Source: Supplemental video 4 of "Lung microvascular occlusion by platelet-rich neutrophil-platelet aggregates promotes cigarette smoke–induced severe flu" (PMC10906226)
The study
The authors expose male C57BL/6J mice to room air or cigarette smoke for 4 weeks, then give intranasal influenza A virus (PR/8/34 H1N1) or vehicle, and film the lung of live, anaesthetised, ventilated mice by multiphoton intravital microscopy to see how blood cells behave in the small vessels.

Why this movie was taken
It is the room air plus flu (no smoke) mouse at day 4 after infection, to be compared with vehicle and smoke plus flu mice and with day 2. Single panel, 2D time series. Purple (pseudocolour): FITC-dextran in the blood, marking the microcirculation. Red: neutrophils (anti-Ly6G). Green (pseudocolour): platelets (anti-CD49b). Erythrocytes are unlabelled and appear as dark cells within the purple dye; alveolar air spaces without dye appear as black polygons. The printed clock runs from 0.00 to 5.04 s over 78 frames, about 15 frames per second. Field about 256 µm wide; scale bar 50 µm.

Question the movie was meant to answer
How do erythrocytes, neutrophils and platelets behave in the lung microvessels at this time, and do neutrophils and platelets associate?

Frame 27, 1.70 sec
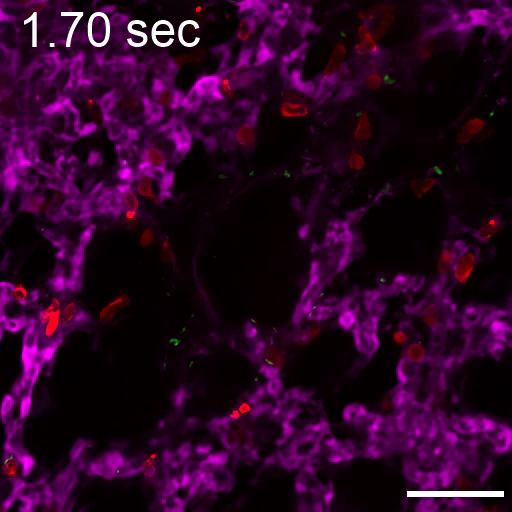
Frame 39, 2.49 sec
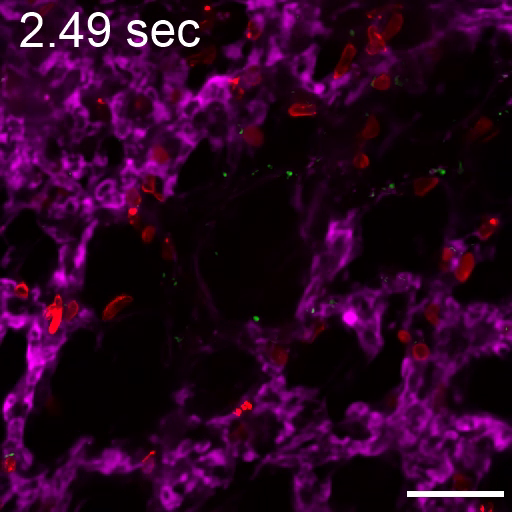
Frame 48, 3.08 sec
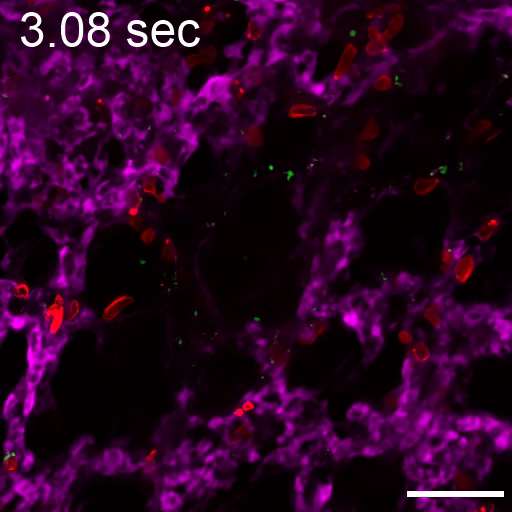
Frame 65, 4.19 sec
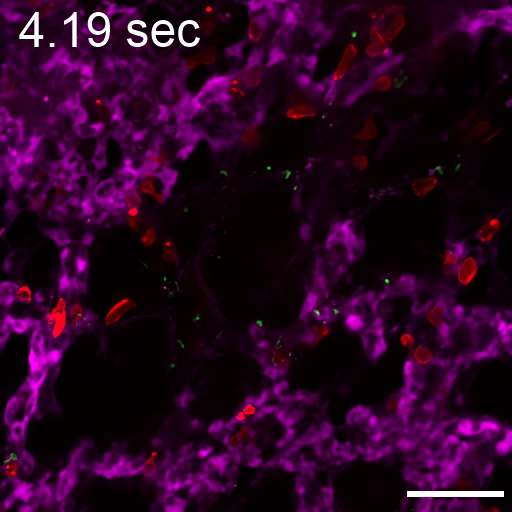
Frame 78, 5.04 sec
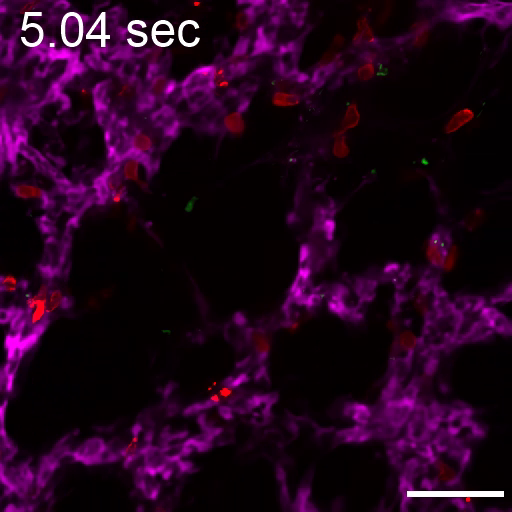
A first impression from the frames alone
A micron-sized Ly6G-positive particle stays fixed among clustered platelets. Seen: a tiny Ly6G speck, much smaller than any neutrophil, recurs at near-end-expiration (frames 20, 29, 38, 45, 47, 48, 56, 64, 65, 73). It keeps almost the same offset from the elongated neutrophil, within about 1 µm by eye. In several later views it also carries signal from the dye channel, and platelet specks surround it. The notes describe the platelets here but not this particle. Inference: it could be a neutrophil fragment, tether or vesicle, or extracellular-trap remnant held on the wall and collecting platelets. This would be a neutrophil-platelet interaction missed by counting only whole neutrophils. It could also be an antibody aggregate, autofluorescent debris, or the tip of an out-of-plane neutrophil.

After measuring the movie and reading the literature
Fixed two-colour speck near platelets, probably not neutrophil
One speck about one micron wide really does sit still beside platelets in one infected mouse lung, but it also shines in the blood-dye colour, so it may well be a glowing granule or debris rather than a piece of neutrophil, and the movie cannot settle which.

What cannot be tested comes first: there is no unstained control, raw channel, z-stack or second label, so the speck's identity is inference, and it is one object in one mouse.

The speck itself is real. It appears near end-expiration in 7 of 9 breaths, 16 frames, at one position relative to the elongated neutrophil within about 1.5 µm, and is 1.1-1.6 µm across. Noise would not return to one tissue position.

Calling it Ly6G-positive is the weak step. Blood dye is displayed as red plus blue, and neutrophils as almost pure red. The speck's blue/red ratio is above 0.34, the highest among the red objects listed in frame 47, in 15 of 16 frames, and at least 0.78 in 8 of 16. Two points soften this: those red objects were selected for being red, and the speck is red-dominant in 6 of 16 frames. The dye-channel signal is present when it is first seen, so it is not simply acquired later. The authors subtracted autofluorescence and bleed-through before display, and a three-pixel spot in compressed video carries no finer colour reading.

Why it comes and goes is open. Neighbouring cells and dye brighten through the same breaths, which fits a slow focus shift. But green specks were visible at the site before the speck appeared, and in frame 74 it is missing while the nearby neutrophil is at its largest. Arrival and loss are not excluded.

The platelets are persistent: 52-76% of green pixels near the site overlap between breaths, against 2-13% when shifted, in 6 of 6 breath pairs. The nearest is typically 3.5 µm away, closer than for about 93% of dim-wall pixels. Platelets are strung along that wall, so one object does not show that it gathered them; in frame 20 none is bright nearby.

The same arrangement was shown in 0 of 5 other movies. Red-and-magenta puncta do occur in 2 of 5: cell-shaped groups in smoke-plus-flu day 4 and a static group in flu day 2. They resemble granular phagocytes, though no marker proves it. Two dots mainly red in the movie are magenta in Figure 2C. Vehicle zeros carry no weight because the detector missed the visible clusters.

My judgement: two-channel granule or debris 55%, neutrophil fragment 23%, antibody clump 14%, neutrophil tip 8%. The paper does not discuss it in the text and figures I saw. The nearest known work, neutrophil vesicles taken up by platelets, is not reproduced here.

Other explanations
1. Neutrophil-derived fragment, tether, vesicle or trap remnant holding platelets, about 23%. FOR: red excess, red-dominant in 6 of 16 frames, fixed position, close and persistent platelets. AGAINST: strong dye-channel signal in 8 of 16 frames, unlike the neutrophils measured; no visible tether; no label to test it. Dye held on a fragment could rescue it.
2. Antibody aggregate, free or taken up, about 14%. FOR: antibody was injected just before imaging; compact and bright. AGAINST: a pure AF546 clump should lack FITC signal unless bleed-through was imperfectly removed.
3. Tip of an out-of-plane neutrophil, about 8%. FOR: 2D movie, breathing changes depth, a neutrophil lies about 20 µm above it in the image. AGAINST: stays punctate in 7 of 7 breaths where seen, never widens into a cell body.
4. Compression or display noise as sole cause: rejected, because it recurs at one tissue position in 7 breaths. Compression and subtraction do make single-frame colour of a 3-px spot unreliable.

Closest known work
Nearest: PMC5116072 (opened): platelets on neutrophils induce neutrophil vesicles that platelets take up during bacterial pneumonia. Same: lung, neutrophil-platelet-vesicle link. Differs: bacterial model, vesicles shown by biochemistry and other assays; the passages read show no fixed wall particle in vivo.
PMC8632260 (opened): intravital imaging of influenza lung shows platelet aggregates and extracellular histone/elastase (traps). Same: infected lung, platelets, neutrophils. Differs: trap labels used; no single dye-positive speck in the passages read.
PMC8700313 (abstract only): neutrophil vesicles activate platelets after pneumolysin.
PMC8093439 (abstract only): macrophage autofluorescence under two-photon in vivo; supports the autofluorescence reading in kind only.
Left as new: nothing established; only one unidentified speck.

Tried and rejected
Arrival and departure of the speck: not established and not excluded; neighbours brighten over the same breaths, and local green falls in frame 74 (264 against 1,613 in frame 73), but local green is just as low in frame 20 (260) with the speck visible. Late dye acquisition: rejected, dye-like signal is present at frame 19 and B/R fluctuates. Saturation as the cause of magenta: rejected. Correlation with surroundings (22 frames, a check: local green rho 0.64, local dye 0.85): not used, because the dye measure includes the speck. Automated punctum census as a vehicle-versus-flu test: failed its positive control (video 6) and in video 4 also caught dye-only spots. Platelet enrichment as a firm result: rejected, one object and a null that includes platelet-free wall. Searches gave no direct match.

